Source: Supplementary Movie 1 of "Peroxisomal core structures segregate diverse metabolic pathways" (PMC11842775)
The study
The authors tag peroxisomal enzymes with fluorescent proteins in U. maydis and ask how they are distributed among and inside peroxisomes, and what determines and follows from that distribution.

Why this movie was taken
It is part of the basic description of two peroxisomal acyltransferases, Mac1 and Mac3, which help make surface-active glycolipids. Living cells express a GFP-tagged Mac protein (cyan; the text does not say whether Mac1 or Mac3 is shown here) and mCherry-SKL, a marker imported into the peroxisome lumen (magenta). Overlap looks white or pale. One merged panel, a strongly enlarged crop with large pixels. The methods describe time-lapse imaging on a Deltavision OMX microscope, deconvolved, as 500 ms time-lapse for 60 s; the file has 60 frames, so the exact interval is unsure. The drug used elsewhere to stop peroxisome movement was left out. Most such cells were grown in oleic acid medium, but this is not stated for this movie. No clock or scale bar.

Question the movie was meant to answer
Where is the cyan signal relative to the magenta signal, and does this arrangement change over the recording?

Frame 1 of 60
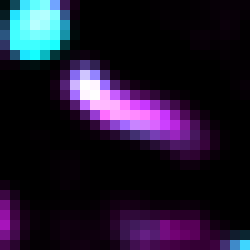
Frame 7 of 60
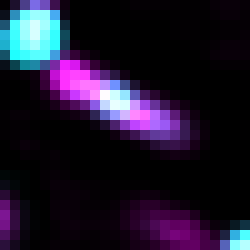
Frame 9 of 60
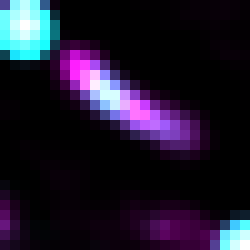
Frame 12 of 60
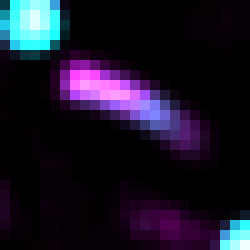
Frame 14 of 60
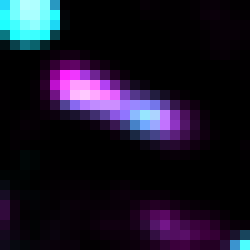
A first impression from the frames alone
One Mac-GFP cluster travels back and forth inside a single peroxisome while staying a unit. Seen: Mac-GFP is concentrated in one zone at the near end (frames 1-5), in the middle (6-9), in the far half (11-14), back near the tip (17), around the bend (21-31), at the middle (33-34, 40, 46) and at the near end again (50-60). Between frames 17 and 18 it steps about half-way back without leaving a trail, and it stays inside the outline as the organelle bends. Established: a freely soluble matrix protein should even out quickly along so small a compartment. Inference: most of the uneven Mac is held in a cohesive condensed or assembled body, or a membrane raft, that moves through a lumen otherwise shared with mCherry-SKL. A mobile sub-compartment goes beyond a static 'patchy' distribution. A small Mac-rich peroxisome riding on this one is the main rival.

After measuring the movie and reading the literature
Enzyme-rich spot shifts along one peroxisome, then parks
In the one elongated fungal peroxisome filmed, the place richest in the enzyme Mac3 shifts back and forth over about half the organelle's length and then stays at one end, while a marker filling the organelle does not shift with it; whether one intact cluster makes the journey is not settled.

One tubular peroxisome was filmed (n = 1). What could not be tested comes first: no membrane marker, no z, no bleaching, no second organelle, and no other movie. Position inside the lumen, cohesion and generality are therefore inference.

mCherry-SKL fills this peroxisome, brightest at the upper-left end. GFP, named GFP-Mac3 in the legend of Fig. S2h, is uneven. Green and red separate exactly. Unrolled along the axis, the GFP maximum starts near the upper-left end, reaches two thirds of the length by frames 10-14, returns near that end at frame 17, varies between the near third and far half until about frame 49, then stays at the tip for eleven frames. Red does not follow. Position varies by 0.161 of the length, against 0.013-0.031 for a simulated static spot and 0.047-0.085 if GFP noise is doubled; the 33 single-lobed frames alone give 0.153. Relocation is real in this organelle. Weaker points: in the 26 frames without saturated green the spread is 0.096, and smooth frame-to-frame travel is significant for frames 6-49 (p = 0.004) but not 15-49 (p = 0.064).

'Stays a unit' is not confirmed. Two lobes are needed in 27-29 of 60 frames, against 2-9 expected from single spots with red-like noise, though 19-27 with doubled noise. One moving spot is the better model in single-lobed frames (22 of 33), but three fixed sites win in two-lobed ones (18 of 27). In-plane brightness is not conserved, with one 37% jump. Splitting, exchange, blur and defocus remain open.

The spot keeps within half a pixel of the red ridge through the bends and carries no extra mCherry, which disfavours, but does not exclude, a second body riding outside; the authors themselves considered cores outside or budding. In other cells, Mac3 foci resist detergent and lie in the lumen by immunogold.

The paper prints this sequence in Fig. S2h, where the GFP maximum changes place, but the text says only that foci are 'stable over time'. 'Stable' can mean persistent. The nearest behaviour in a paper I opened is mitochondrial nucleoids moving within a mitochondrion (PMC5595809). What is left as new is the measured relocation and parking of a Mac3-rich zone in one peroxisome. It is a lead, not a general property of cores; volumetric imaging with a membrane marker, bleaching and many organelles would decide.

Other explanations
1. Several weaker clusters, or one that splits or exchanges material with a near-end pool (25%). For: 27-29 of 60 two-lobed frames, including 26-28, 38, 39 and 41-45; three fixed sites fit those better. Against: 33 frames have one lobe and range over 0.175-0.70. Motion blur or doubled GFP noise could also give two lobes.
2. A small Mac-rich peroxisome or bud sliding along the outside (about 12%). For: no membrane marker, z unresolved, neighbouring bodies have saturated GFP, and the authors told referees some cores may be outside or bud off. Against: offset at most 0.45 px through all bends; no extra mCherry at the spot (-5%, n = 43 frames; about -3% and not significant in frames 15-50 and 23-50, lower tail 0.15 and 0.20). This disfavours only a body carrying mCherry-SKL.
3. Focus, tilt or deconvolution noise (about 8%). For: green and red totals co-vary (r = 0.71); doubled noise makes many false lobes and position SD 0.047-0.085; unsaturated frames give only 0.096. Against: observed SD 0.161 overall and 0.153 in single-lobed frames; long dwells at different places; red does not wander.
4. Halo of the bright neighbour: rejected as the main cause; it was masked and the spot is often far from it.
5. Channel shift: a fixed shift cannot make the spot wander.

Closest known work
NEAREST, PMC11842775 (source, opened): the same organelle and sequence is printed as Fig. S2h; foci called stable. Left as new: measuring that the GFP-rich zone relocates and then parks.
Nearest behaviour, PMC5595809 (opened, passages): mitochondrial nucleoids actively move within one mitochondrion and attach and detach within 2 min. Same kind: an assembly moving inside an organelle. Different organelle and cargo.
PMC7718247 (opened, passages): Arabidopsis peroxisomes have intralumenal vesicles and protein compartmentation; membrane vesicles, not a protein core; no core motion in the passages read.
PMC9133605 (opened, passages): U. maydis Pex5 study; nothing on moving foci in the passages returned.
PMC10703421 (search result only): protein aggregates in yeast mitochondrial matrix and their inheritance.
PMC4775156 (search result only): alcohol oxidase crystals in yeast peroxisomes.
PMC9882315 (search result only): whole Woronin bodies move, not a core within a peroxisome.
No report found of a matrix-protein core moving along a single peroxisome; the search covers titles and abstracts only.

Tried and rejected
Duplicate frames (none). Halo of the neighbour (masked). Static spot plus noise: SD 0.013-0.031, or 0.047-0.085 at doubled noise, v 0.161. Two fixed flickering sites: much worse; three fixed sites not excluded, and better in two-lobed frames. Extra mCherry at the spot: none. Exclusion of mCherry by the core: not robust, not claimed. True splitting into two: not claimed, since doubled noise imitates it. Diffusion constant: not given, calibration uncertain.

